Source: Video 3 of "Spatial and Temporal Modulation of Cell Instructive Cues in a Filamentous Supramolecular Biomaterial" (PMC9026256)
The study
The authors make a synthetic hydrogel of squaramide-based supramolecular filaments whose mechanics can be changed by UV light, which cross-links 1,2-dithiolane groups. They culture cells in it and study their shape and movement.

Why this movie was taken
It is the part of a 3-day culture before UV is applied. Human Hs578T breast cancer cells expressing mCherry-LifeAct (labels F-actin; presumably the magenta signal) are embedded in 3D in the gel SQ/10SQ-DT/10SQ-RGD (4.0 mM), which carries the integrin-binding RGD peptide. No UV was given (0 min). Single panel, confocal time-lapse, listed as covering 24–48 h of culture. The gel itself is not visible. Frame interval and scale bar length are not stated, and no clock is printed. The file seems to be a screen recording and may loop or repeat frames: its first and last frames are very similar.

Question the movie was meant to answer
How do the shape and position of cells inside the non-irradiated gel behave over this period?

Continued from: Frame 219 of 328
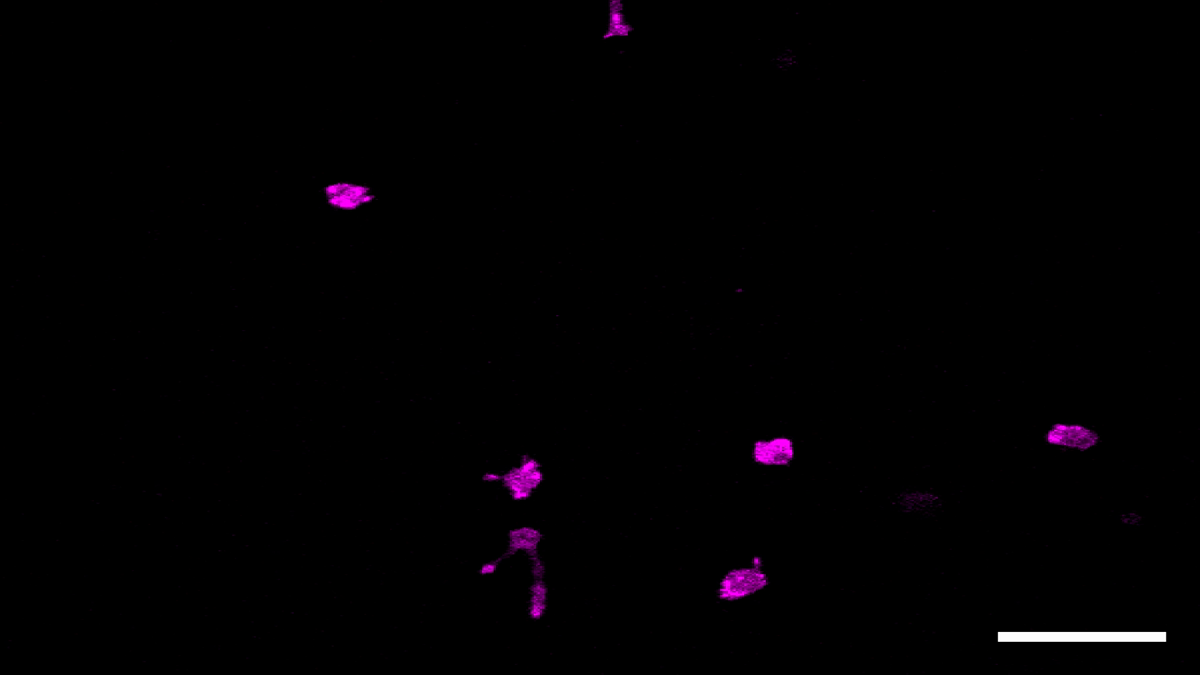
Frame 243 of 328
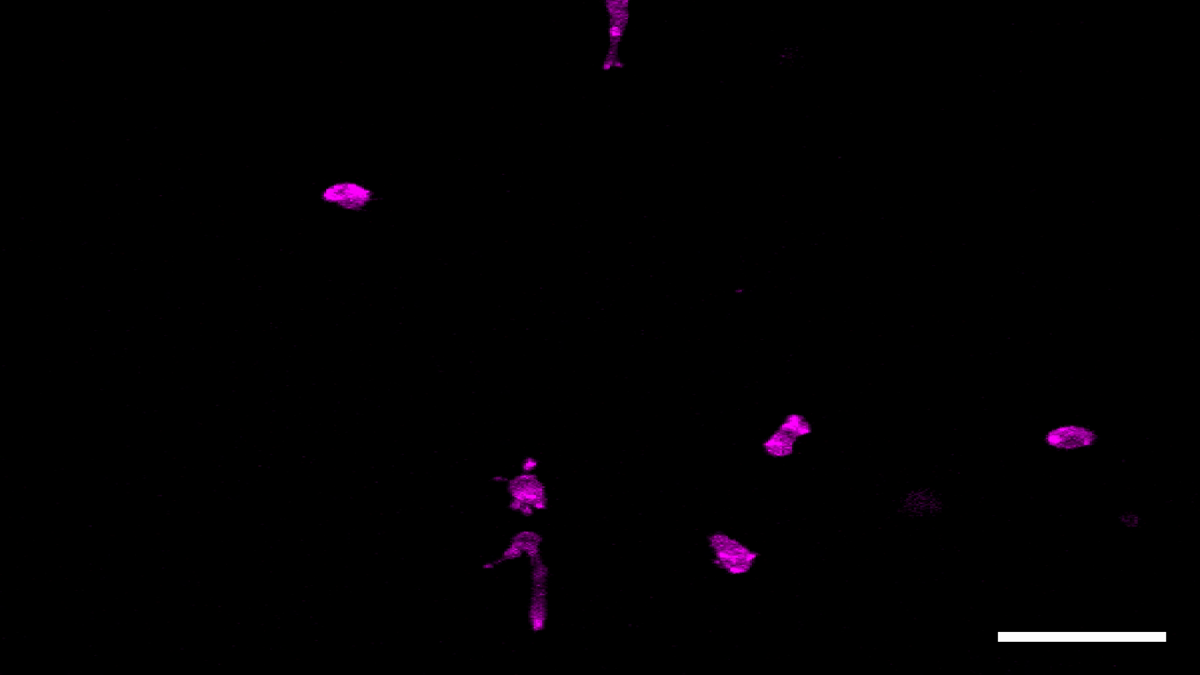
The former V-shaped cell is shuttling its contents between two ends rather than committing to either. It stays an F-actin-rich ball, then quickly stretches into a rod and a dumbbell with a narrow waist. Most of its mass returns to one end, leaving a small knob, before refilling the other lobe. That reversal argues against cytokinesis; probably actomyosin drives cytoplasm through a tight spot in the gel, with the nucleus perhaps limiting passage.

The balance I proposed for the two-legged partner is tipping. Its shorter leg loses its actin-dense tip, while the longer leg extends slightly, keeps its bright tip and thickens as the body narrows to an arch, though some body may be leaving the focal plane.

The former dumbbell cell throws buds from one flank after another, then abruptly shifts more than half its width in a new direction. The uppermost cell withdraws its foot to a thread, then returns with a thicker, splayed process. The far-side and legged cells stay compact and hardly travel.

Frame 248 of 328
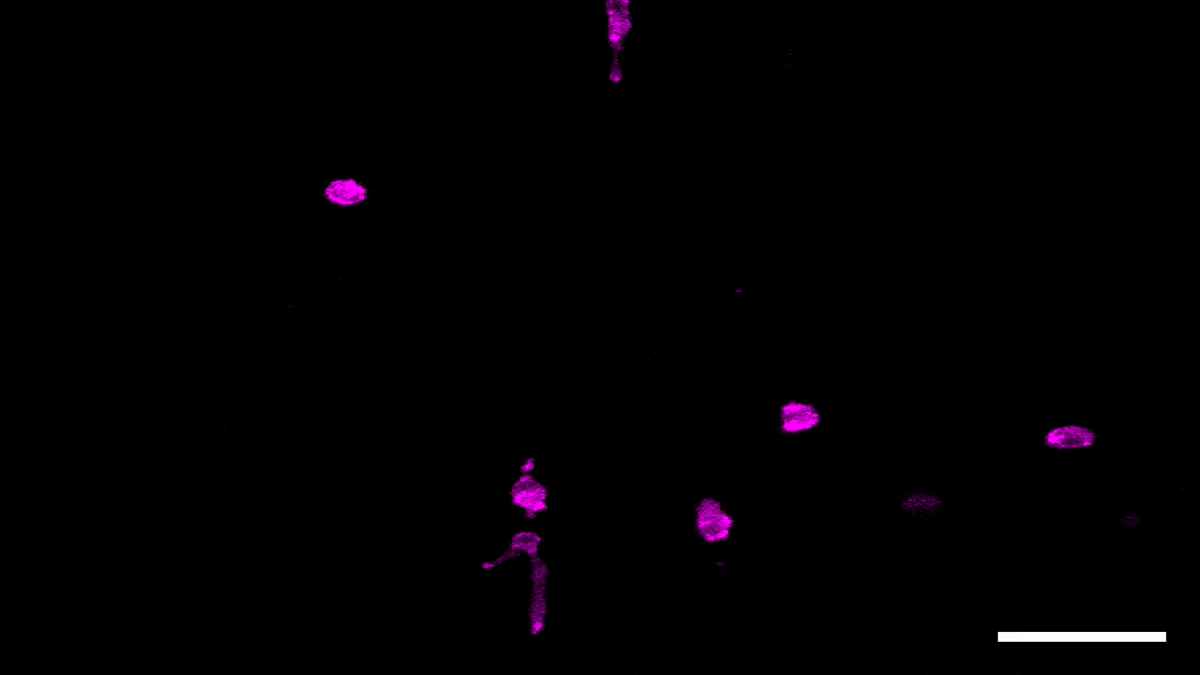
Two neighbouring cells complete short migration steps by emptying and withdrawing their rears, so narrow passages slow bodies in this gel but do not trap them. The former V-shaped cell resolves its dumbbell: one lobe quickly drains into the other, shrinks to a thin F-actin-dense tail that lingers, then disappears into a rounded body. The waist was therefore a transit stage, further evidence against cytokinesis. The body lands on the outer of the two sites it has already occupied, so the waist probably marks the tight passage between them.

The former dumbbell cell first swells a blunt, F-actin-poor lobe forward while F-actin stays denser in the rear, then draws the rear up and shifts by nearly a cell width. Contraction probably pushed cytoplasm into a pressure-driven, bleb-like front, unlike the actin-tipped legs elsewhere. A speck remains where a small rear nub had been, probably a gripped tail tip or shed fragment.

The uppermost cell merges its splayed foot into one tip and advances, its stem filling behind. The two-legged partner hardly changes in this short interval: its shorter leg's tip is F-actin-rich again, but the longer leg keeps the contents it has gained.

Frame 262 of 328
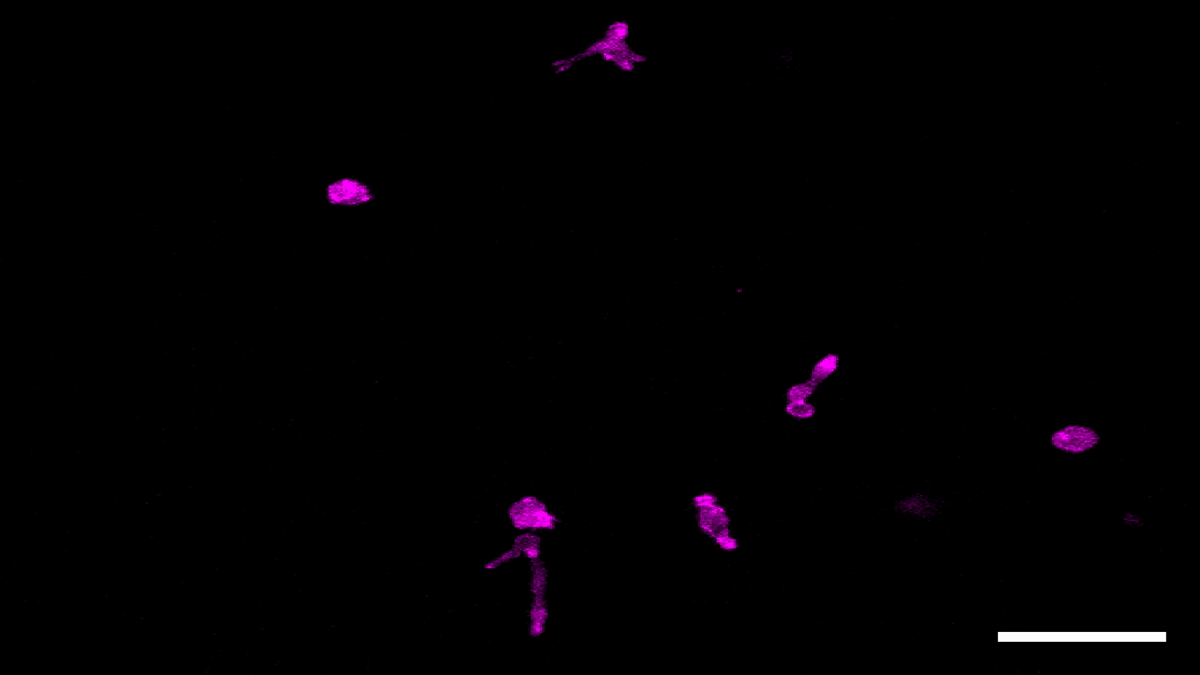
The cells start another round of polarisation, with competing fronts again being resolved into one. The former V-shaped cell buds, elongates, then sends out two processes side by side. One disappears while the other lengthens, and its tip swells into a dense F-actin knob as the body shrinks to two small, thin-rimmed lobes. Contraction is probably driving cytoplasm through the narrow neck, but the rear has not yet followed.

The former dumbbell cell reaches back to where it left its speck. An actin-tipped stalk appears there as the speck vanishes, then thickens, and the cell ends stretched with F-actin at both poles. This favours a retained tail over a shed fragment.

In the separated pair, the upper cell absorbs its thin process and shifts toward its partner, F-actin gathering on that side. The partner keeps both legs, but its long leg now holds more than half of the cell's F-actin signal and its body has dwindled to a small arch, so the leg is no longer just a probe: the body is probably draining into it. The uppermost cell briefly pulls back, then branches and brings its body into the field. The far-side and legged cells remain compact.

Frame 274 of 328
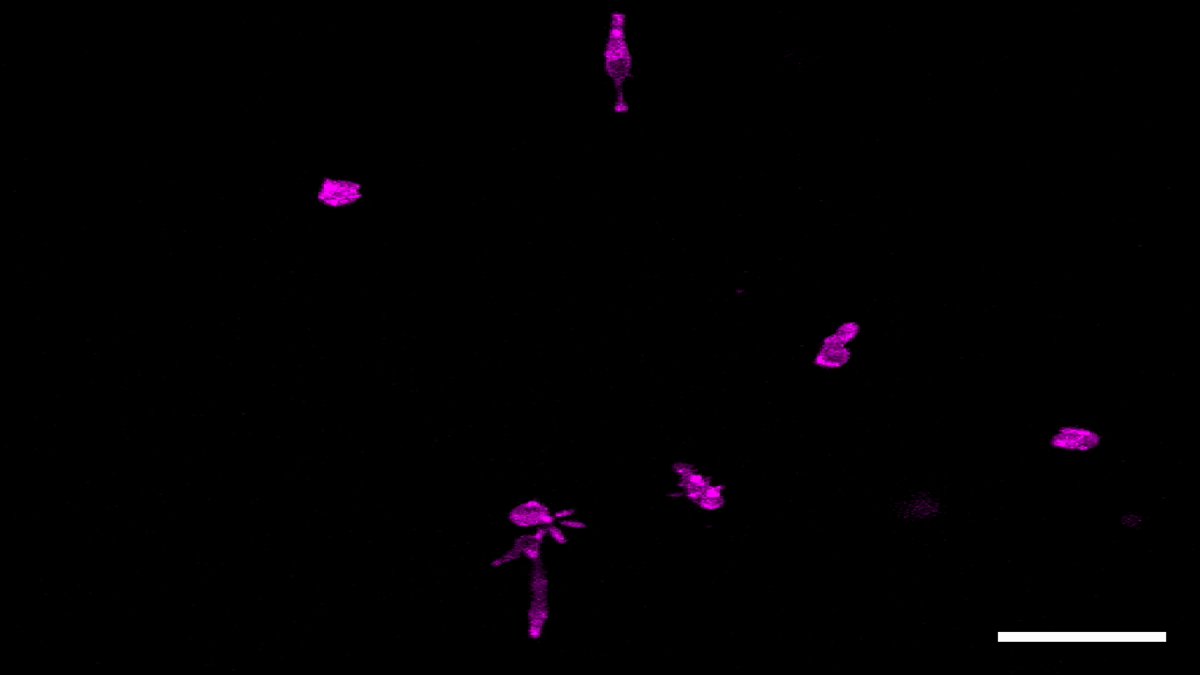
The former V-shaped cell completes the step it had prepared, supporting the idea that pulling up the rear is the slow part of moving through this gel. It stays stretched between its front knob and rear lobes for most of the interval, then quickly drains and shortens the rear, gathering near the former front. A new lobe projects ahead, and F-actin is dense along the trailing edge, consistent with rear contraction.

The former dumbbell cell holds its actin-rich foot on a narrowing neck, then abruptly draws it in and shifts the opposite way, ending ragged with small buds. That foot probably lost its grip.

The pair's upper cell turns its F-actin accumulation into a fan of separate fingers from one spot, while its body barely moves. Actin growth may be probing several gaps from one opening. Its partner's small arch and shorter leg hold their place while the long leg goes on filling.

The uppermost cell thins and loses its long process while extending actin-tipped processes at right angles, so it repolarises. The far-side and legged cells remain compact.

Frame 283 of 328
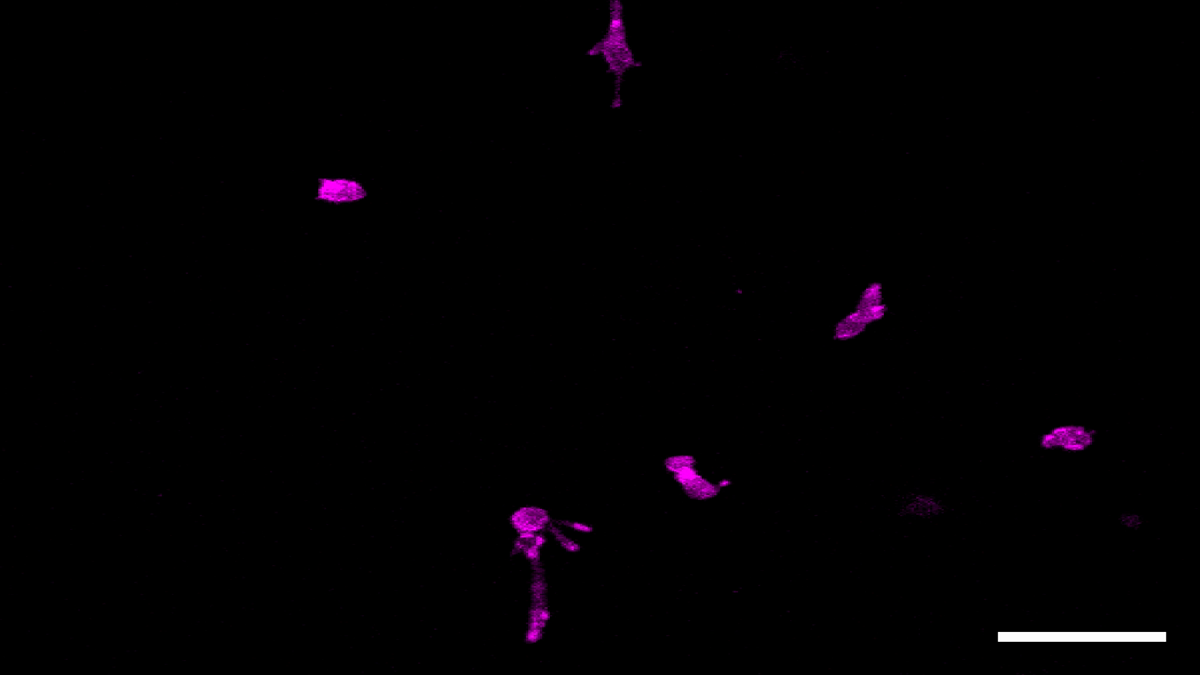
The former V-shaped cell turns its recent step into more sustained travel, keeping the same front-rear axis for once. Its lobe extends into a rod while F-actin stays dense at the rear rim, and the body follows by roughly a cell width. The rim then fades as the front forks, consistent with rear contraction giving way to renewed probing.

The former dumbbell cell quickly replaces its ragged buds with a smoother two-lobed shape, then largely stalls. F-actin concentrates at the waist between the lobes, probably where cortex contracts or folds in a tight passage, though cytokinesis cannot be excluded from this alone. A small actin-tipped stalk persists at the opposite pole.

In the separated pair, the upper cell reduces its fan to two longer fingers as its body rounds and settles toward its partner. The partner withdraws its shorter leg completely, leaving one axis, and only a small ragged remnant stays where its body was while the long leg gains more signal. Losing the opposing hold probably lets the remaining contents pass into the leg, a slow version of the rear emptying seen in the V-shaped cell. The uppermost cell extends back past the field edge, keeps a thin tail and sprouts side spikes. The far-side and legged cells hardly travel.

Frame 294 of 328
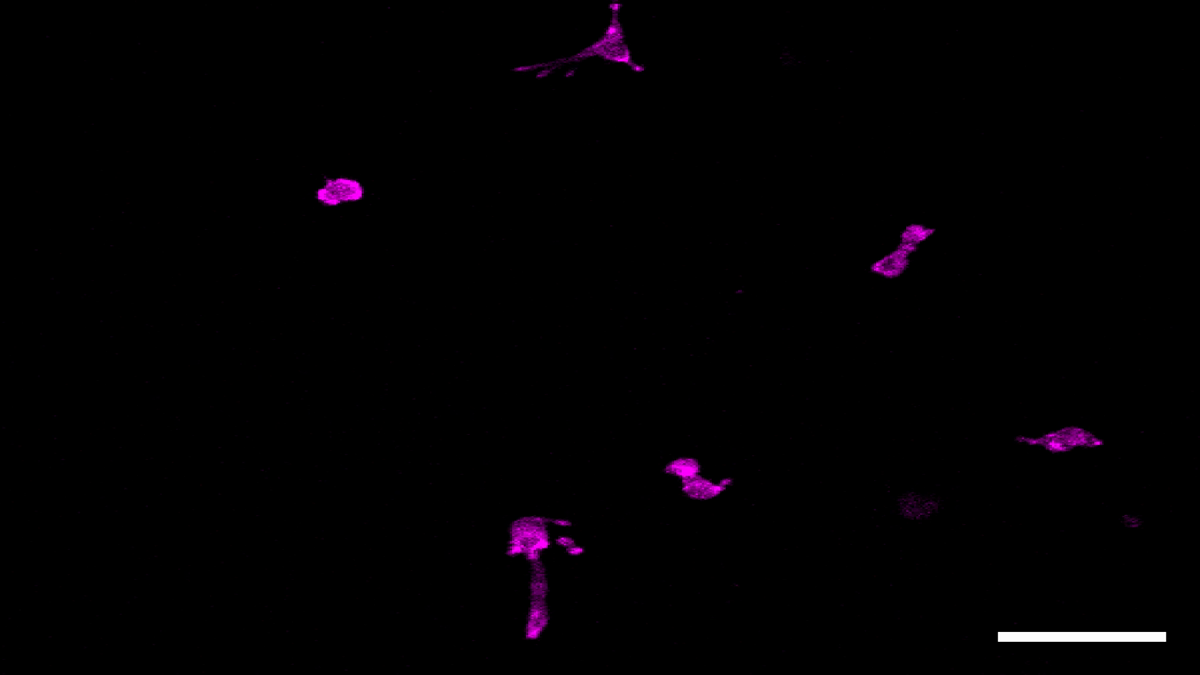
The former V-shaped cell keeps its direction and travels about another cell length, its longest sustained run lately. It resolves its fork by absorbing the side lobe, and the body follows steadily rather than in a jump. A narrow front then swells beyond a waist while F-actin edges the rear again, consistent with rear contraction pushing contents through another tight spot.

The former dumbbell cell stays in place and in one piece. Its F-actin shifts from the waist into the upper lobe even as the waist narrows, which makes a cytokinetic ring less likely.

The uppermost cell quickly loses its thin tail and grows a long, branched, actin-tipped process sideways, while its older process shortens back to the field edge. Its body barely follows. The separated pair's upper cell moves over the place where its partner's body had been, its fingers thinning. Little of that body can still be told apart, while the partner's long leg has become a thick rod that holds most of its signal. Of the two long-compact cells, the one nearer the former V-shaped cell becomes a spindle with processes at both poles, while the other stays rounded.

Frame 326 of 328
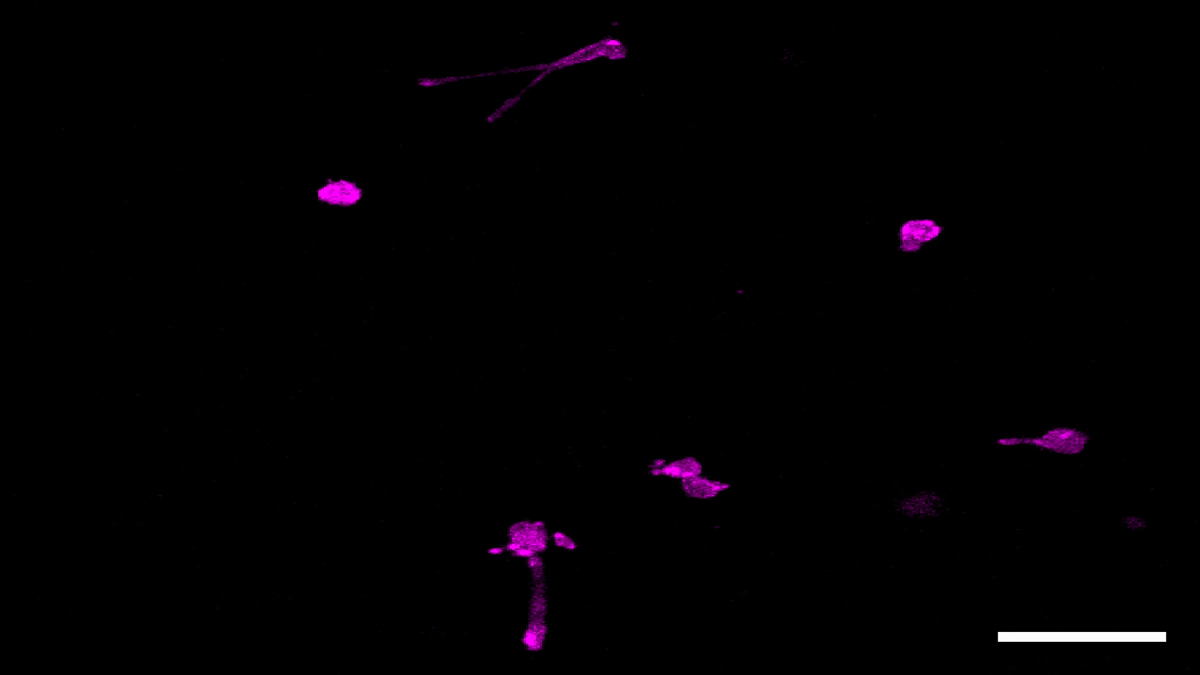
The former V-shaped cell finishes its run by quickly draining the rear lobe into the front one, then stops as a compact ball with an F-actin-rich rim. Apart from a brief bud ahead, it waits until a blunt, F-actin-poor lobe bulges backward, probably a bleb-like start to repolarisation.

The uppermost cell steadily extends two long, thin processes along crossing paths while its older process is withdrawn. Its body stays put and shrinks to a small knob, perhaps feeding the processes or leaving the focal plane. The spindle cell drops its outer process and rounds its body behind a lengthening inward one, so it now has a single axis.

The former dumbbell cell keeps both lobes, but each now buds at its own outer pole. One confined cell pulled by two fronts fits this best, since the cell showed no lasting mitotic rounding before the lobes formed, though late division cannot be excluded.

In the separated pair, the side buds change while the partner's rod lengthens a little and gains signal until it carries about as much as the whole cell did earlier. Its body has thus very probably passed into what began as a leg, a slow translocation rather than a stalled protrusion. Even this late, the unirradiated gel allows extensive reshaping, with travel that is intermittent or slow.

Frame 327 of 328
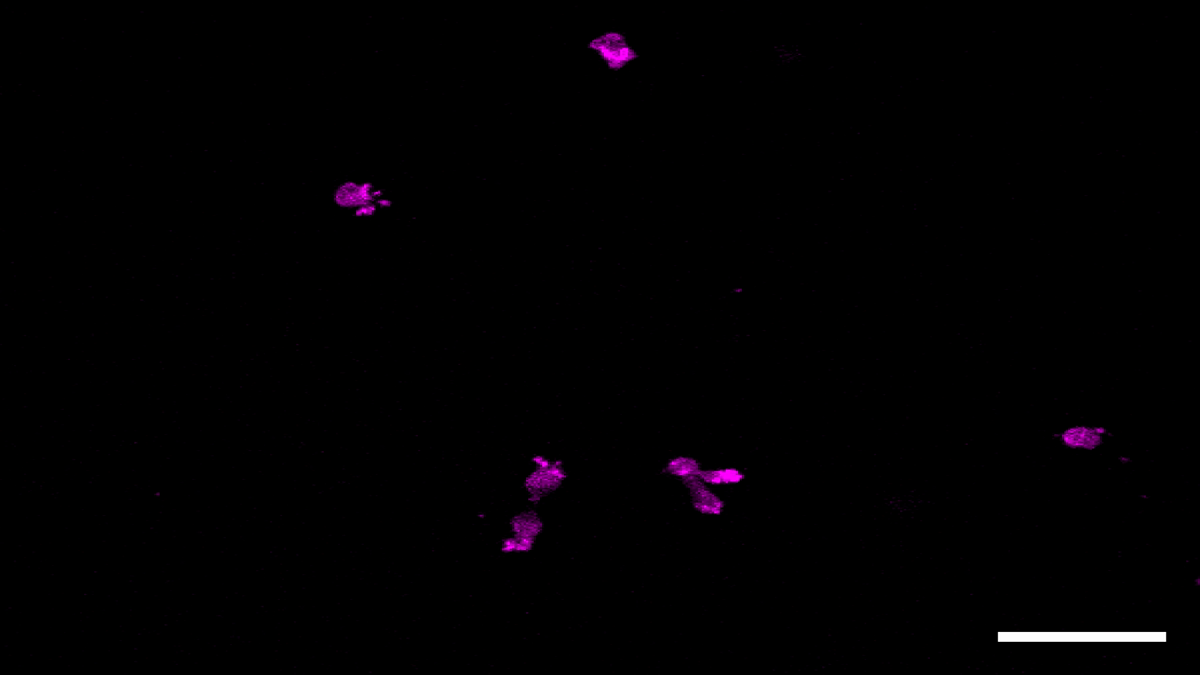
The cells did not make this change: the recording has almost certainly looped back to its start. Every cell switches at once from its late shape to the opening arrangement, with the budded cell, the neighbouring pair and the joined three-lobed group all restored, whereas real remodelling here was never synchronised.

The jump does let us compare start with end. The former V-shaped cell made the only long net journey, about eight cell diameters from the group where it began. Both cells of the pair ended roughly two diameters away in the same direction, the lower one as the rod. The bodies of the other four lie within about half a diameter of their starting places, despite constant reshaping and repeated excursions. A small speck sits in nearly the same place in both frames, so drift of the gel probably explains little of this.

The same seven in-focus cells can be accounted for, so no division was completed, although the two-lobed cell remains unresolved. The unirradiated gel thus permits deformation and travel, but probably only cells that keep a stable front-rear axis get far.

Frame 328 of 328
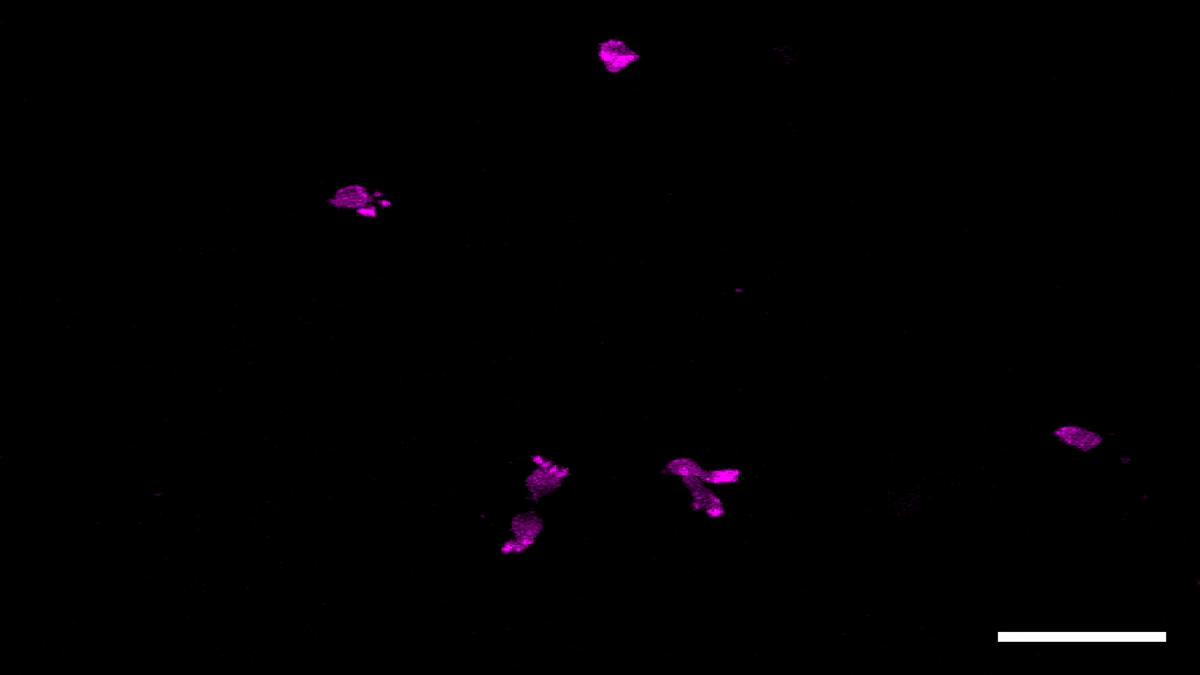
The cells are back to ordinary, small-scale protrusion turnover, which confirms that the recording has restarted: this image matches one from the early sequence, so it is not later behaviour. The bodies stay almost in place while their edges change one cell at a time.

The budded cell loses or absorbs the bud nearest its body, gathers denser F-actin in the lower one and draws its opposite pole to a small point. The far-side cell loses its small bud and tapers at the other end, the uppermost cell becomes more compact, and the lower lobe of the trio gains an F-actin-rich tip. The neighbouring pair barely changes.

One pass of the recording holds about 262 distinct images, the rest being repeats. If they fill the listed 24 hours, one step is at most about 5.5 minutes, and this change seems to span two, since an early image fits between. Blebs in other cells grow for 10–30 seconds and retract within a minute or two [PMC4632591], so the budded cell's persistent, actin-rich buds are probably supported by polymerised actin. The baseline conclusion stands: the gel permits rapid reshaping, with travel far less common.

